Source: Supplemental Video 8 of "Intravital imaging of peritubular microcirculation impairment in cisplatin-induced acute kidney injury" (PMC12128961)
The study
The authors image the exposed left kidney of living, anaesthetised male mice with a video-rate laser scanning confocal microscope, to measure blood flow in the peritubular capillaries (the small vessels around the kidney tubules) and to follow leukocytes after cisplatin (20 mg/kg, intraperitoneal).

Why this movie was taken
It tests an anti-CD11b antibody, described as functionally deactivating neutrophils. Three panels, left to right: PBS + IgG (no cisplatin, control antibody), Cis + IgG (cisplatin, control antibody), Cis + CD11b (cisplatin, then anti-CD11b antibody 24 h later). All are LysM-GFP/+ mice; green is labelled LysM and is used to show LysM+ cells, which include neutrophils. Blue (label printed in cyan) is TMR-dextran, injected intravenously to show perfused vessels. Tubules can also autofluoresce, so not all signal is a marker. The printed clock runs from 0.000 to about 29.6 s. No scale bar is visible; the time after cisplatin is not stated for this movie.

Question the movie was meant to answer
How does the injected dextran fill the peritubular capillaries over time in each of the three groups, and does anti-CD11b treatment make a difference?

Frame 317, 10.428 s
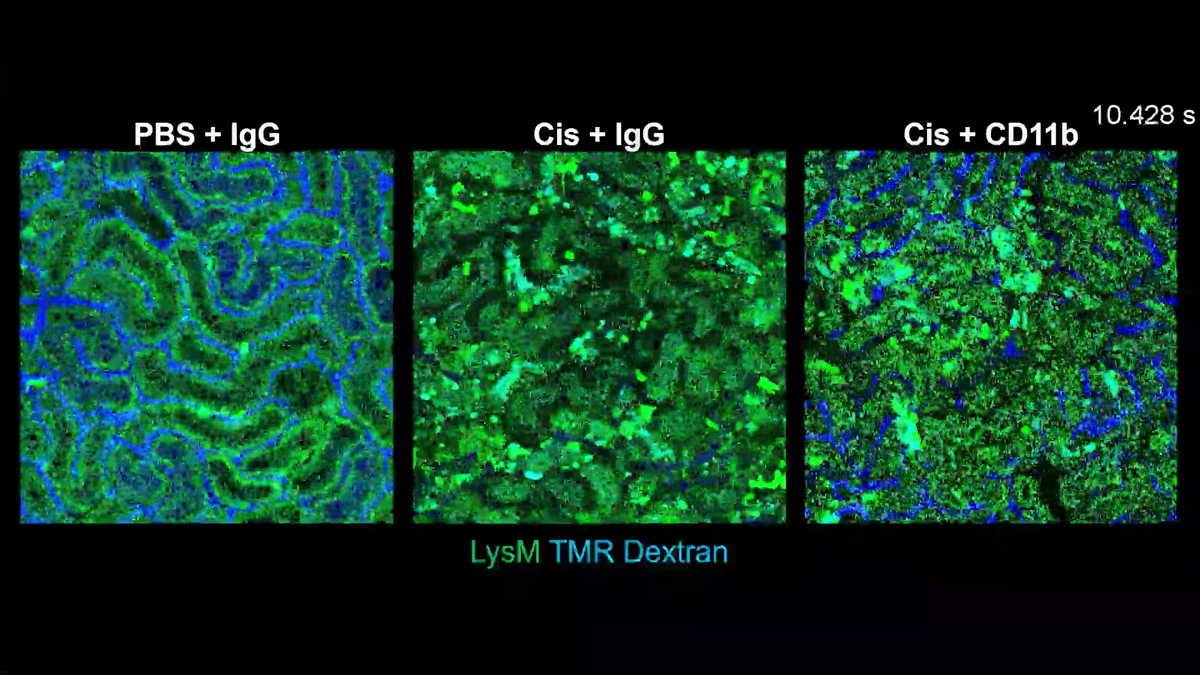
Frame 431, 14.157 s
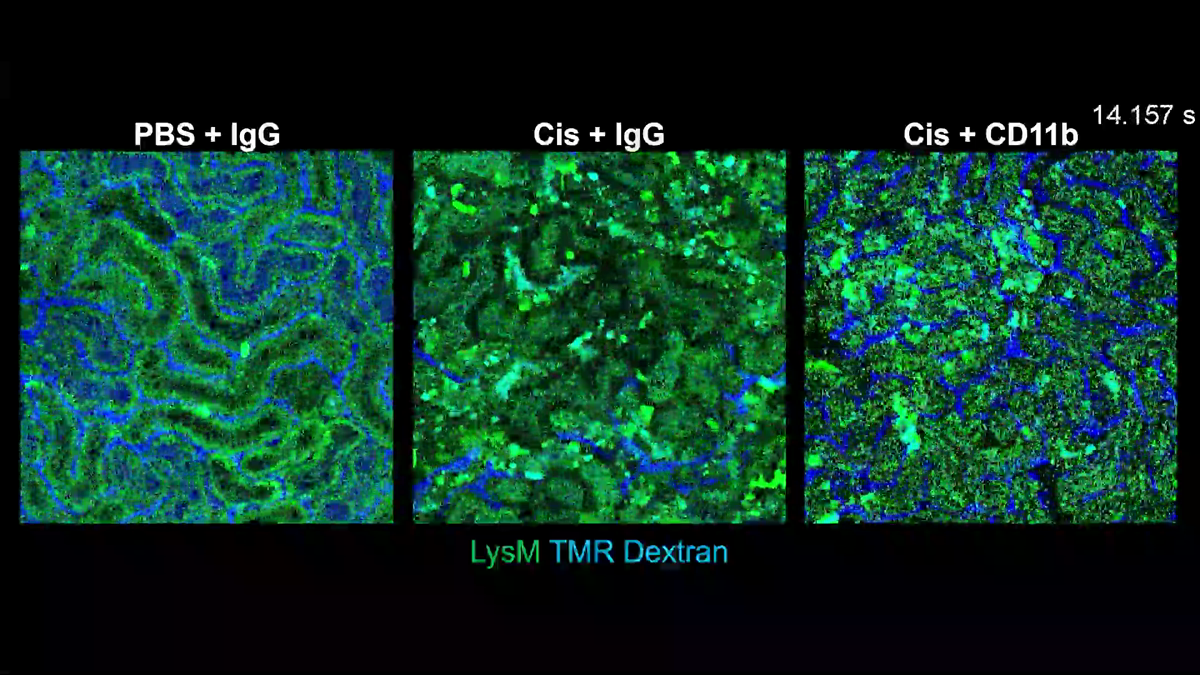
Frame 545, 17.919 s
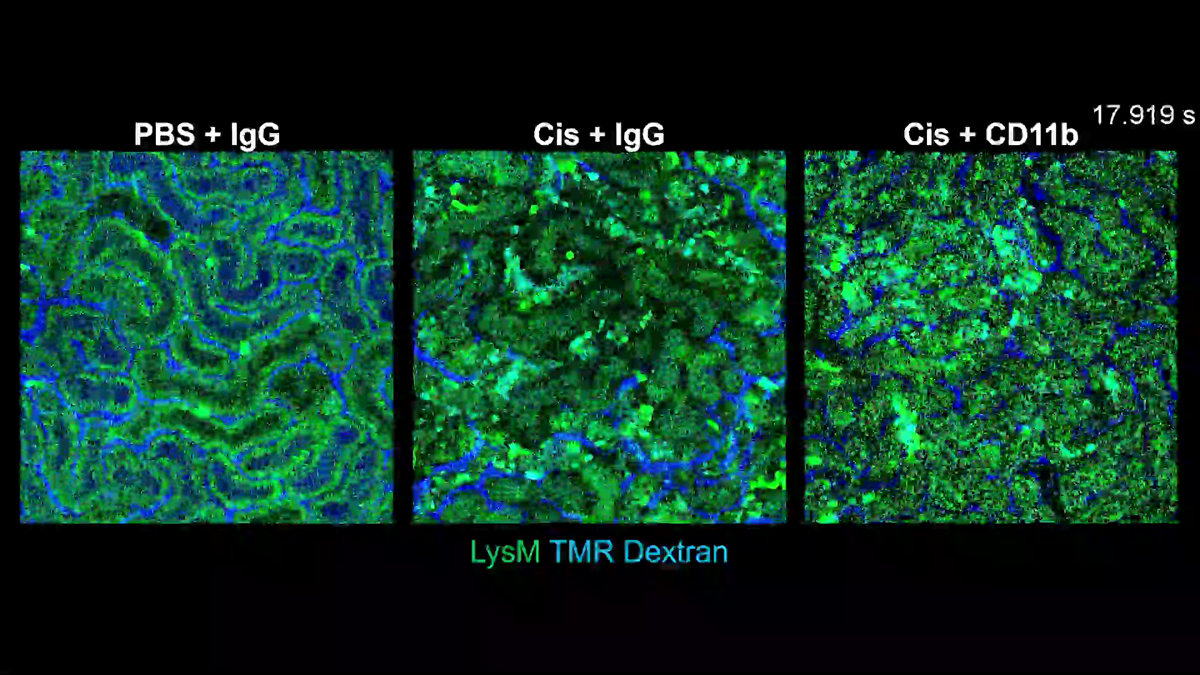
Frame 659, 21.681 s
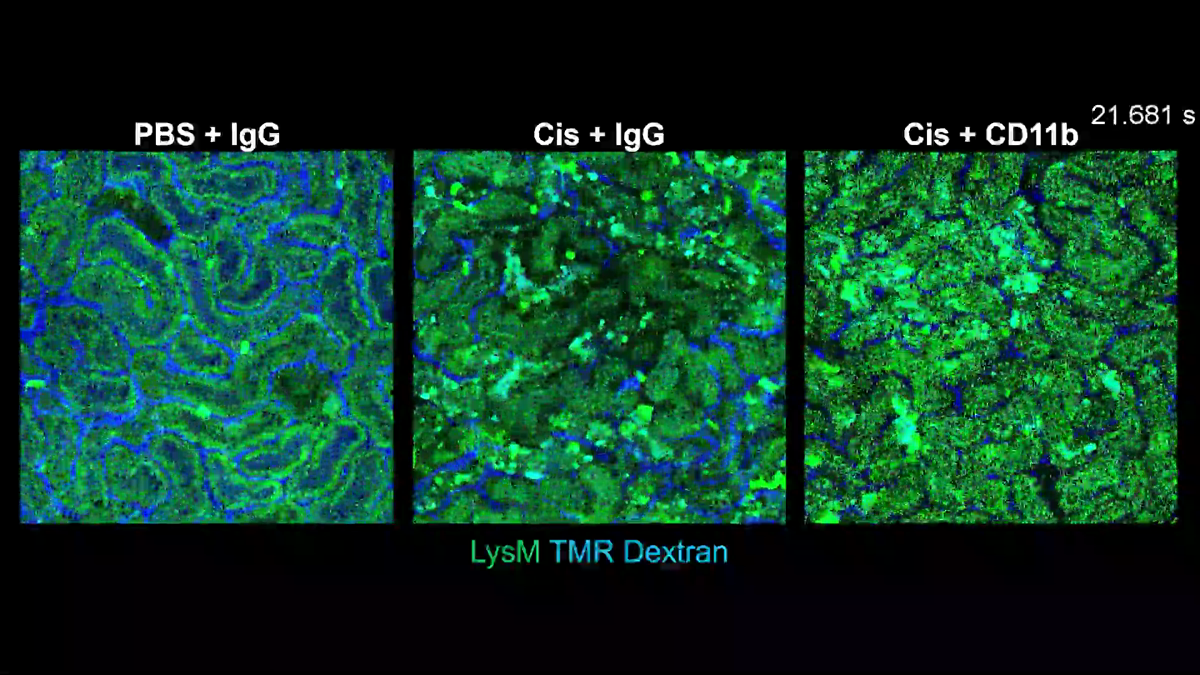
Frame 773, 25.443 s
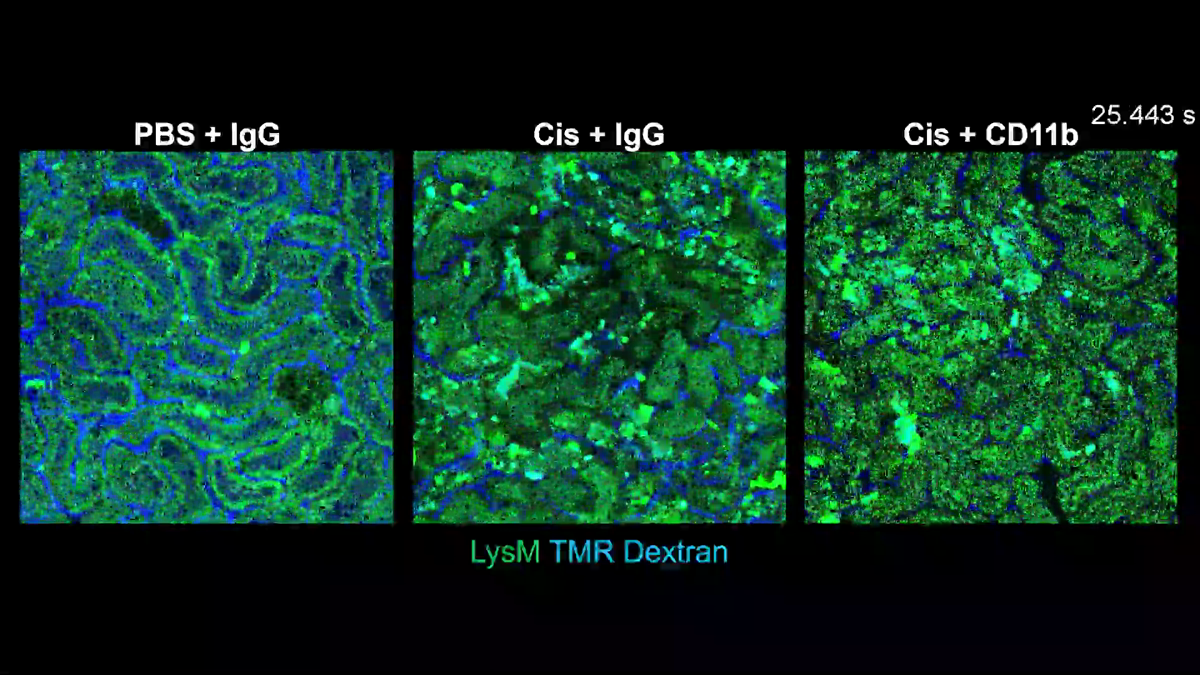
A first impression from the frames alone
Capillary filling improves with anti-CD11b, but filtered tracer does not visibly reach the tubules. Seen: control tubules collect dextran in sequence from about 8.3-9 s, roughly 3 s after the first capillaries. The anti-CD11b capillary bed fills to about 60% of its seams, yet its dim tubules gain about a tenth of the control signal or less over some 22 s. Known: peritubular capillaries are fed by efferent arterioles, so plasma reaching them has normally passed a glomerulus. Inference: post-glomerular flow may recover before filtration or tubular flow does. Possible causes are low glomerular pressure, tubules blocked by debris, or flow that bypasses filtering glomeruli. A smaller or shorter bolus is the main mundane explanation, because this kidney's tracer washes out early.

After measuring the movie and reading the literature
Capillaries refill after cisplatin, but tubules stay empty
In one mouse given cisplatin and then anti-CD11b, injected dye refilled the small kidney vessels almost as widely as in a healthy mouse, yet none of 53 tubule regions took it up in the half-minute film; the cisplatin mouse without that antibody also had none.

First, what is missing. The claim that perfusion recovers without filtration needs a known filterable tracer, a longer film and GFR in the same mouse. None can be obtained here. Tracer size is not stated for this movie, and Methods list both 4 and 2,000 kDa TMR-dextran. Group BUN and cystatin C improved with anti-CD11b, which speaks against lost filtration. There is one field of one mouse per condition.

What is seen is clear. Plasma reaching peritubular capillaries has normally passed a glomerulus, so a filterable tracer should enter tubules seconds later. In the control mouse it does: capillaries fill from about 5 s, tubules gain from about 6-8 s and reach 54 grey levels. In the anti-CD11b mouse the filled capillary area peaks at 25.8% of the field, close to control (27.4%), yet tubules end at 3.7. That residue rises and falls with the capillaries, as out-of-focus vessel light would. After removing it, late gain is 0.08 (-0.31 to 0.46), against 44 in control.

A smaller dose does not explain this alone. At equal cumulative capillary exposure 23 of 30 control regions pass 15 levels, but 0 of 53 in the anti-CD11b mouse and 0 of 38 in the cisplatin mouse given control antibody. Lowering the threshold to 8 gives 28, 0 and 4; other mask distances keep the anti-CD11b count at zero. During first pass 12 of 53 briefly exceed 8, then fall back. Because the control-antibody mouse is empty too, the gap is not an antibody effect.

The paper's two-tracer movie supports this only in part. With 4 kDa dextran, tubules at 96 h after cisplatin lag well behind healthy and 48 h kidneys (0.08 of capillary peak at matched exposure, against 0.44 and 0.40), and bright lumens appear only in the 1-3 h frames. But they are not empty: 57% of 47 regions pass 0.15 of peak by 20 s, and even away from perfused capillaries, where 4-18% pass, a slow rise remains. So that kidney fills slowly, while this one shows nothing, which also strengthens the tracer-size rival.

The best reading is ordinary: persistent cisplatin injury delays or prevents tracer entry, uncorrected by the antibody in this mouse over about 22 s (about 53%). A tracer mismatch is the main rival (23%). Pressure, casts or leak are untested. The source shows delayed tubule filling without antibody and never reports tubules for anti-CD11b (Fig. 5, Suppl. Figs 1 and 6). What is new is one animal of a known kind of gap.

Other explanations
1. Tracer size or lot differs between animals, or the movie used mainly retained dextran. Methods list TMR-dextran at 2,000 and 4 kDa; Video 8 and Fig. 5 state neither. For: end capillary signal is about 75%, 66% and 34% of peak; movie 2 PBS (4 kDa) loses half its capillary signal within about 6 s and tubules reach or exceed it, unlike Video 8 PBS; even Cis96h accumulates some 4 kDa tracer. Against: panels are presented as one experiment. About 23%. Cannot be tested here.
2. Field or timing: few early S1 segments, or filtrate arriving after the recording. For: some PBS regions fill only above about 1,500 exposure units, while Cis+CD11b reaches 1,235; 7 of 30 PBS regions also fail the 15 threshold there. Against: 0 of 53, where 19 of 30 PBS regions already pass at 576. About 15%.
3. Smaller or shorter bolus as sole cause. For: early washout. Against: matched and peak-normalised exposure both give 0 of 53. Display scale differences remain for absolute exposure. About 5%.
4. Clipping, noise or thin tubules. Against: clipping 12%, noise 1.2 levels per region, first-pass haze of 8 levels was detected. About 3%.
5. Antibody-specific uncoupling. Against: Cis+IgG is also 0 of 38, although fewer of its capillaries are perfused; restricting to regions beside perfused capillaries gives 0 of 31. About 1%.

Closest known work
Nearest: PMC12128961 (opened; the source). Suppl. Fig. 1/Video 2 show perfused capillaries with strongly delayed tubule filling in Cis96h. Same kind of gap; differs in no antibody, stated 4 kDa tracer, and some slow filling. What is left as new is only that one anti-CD11b animal with near-control capillary area also shows no tubule filling. PMC8210690 (opened, passages): freely filtered dye tracked into healthy mouse proximal tubule to get single-nephron GFR; same readout, no injury. PMC8988037 (opened, passages): review; small dextran rapidly filtered, large retained, mouse glomeruli usually too deep. PMC5743021 (opened, passages): cisplatin mice at 72 h with lower renal flow and capillary velocity and tubular casts; treatment improved flow and plasma urea/creatinine together; tubule filling not measured in the passages read. PMC9192459 and PMC3580749 seen in search only. My searches found no paper on tubule filling after anti-CD11b in cisplatin AKI.

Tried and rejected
Drift, duplicates, saturation, clipping, flicker: do not explain it. Smaller bolus as sole cause: rejected by matched and normalised exposure. Small Cis+CD11b rise as uptake: rejected, it follows haze. Result depending on threshold or mask distance: rejected. Antibody-specific effect: rejected, Cis+IgG also 0 of 38. Withdrawn: my claim that Cis96h shows the same gap. My first Cis96h mask excluded late-bright pixels; without that exclusion 57% of regions pass 0.15 of peak by 20 s, and stricter masks still show slow accumulation. Movie 1 is partly saturated and movie 3 ends at about 15 s, so neither settles tracer size.

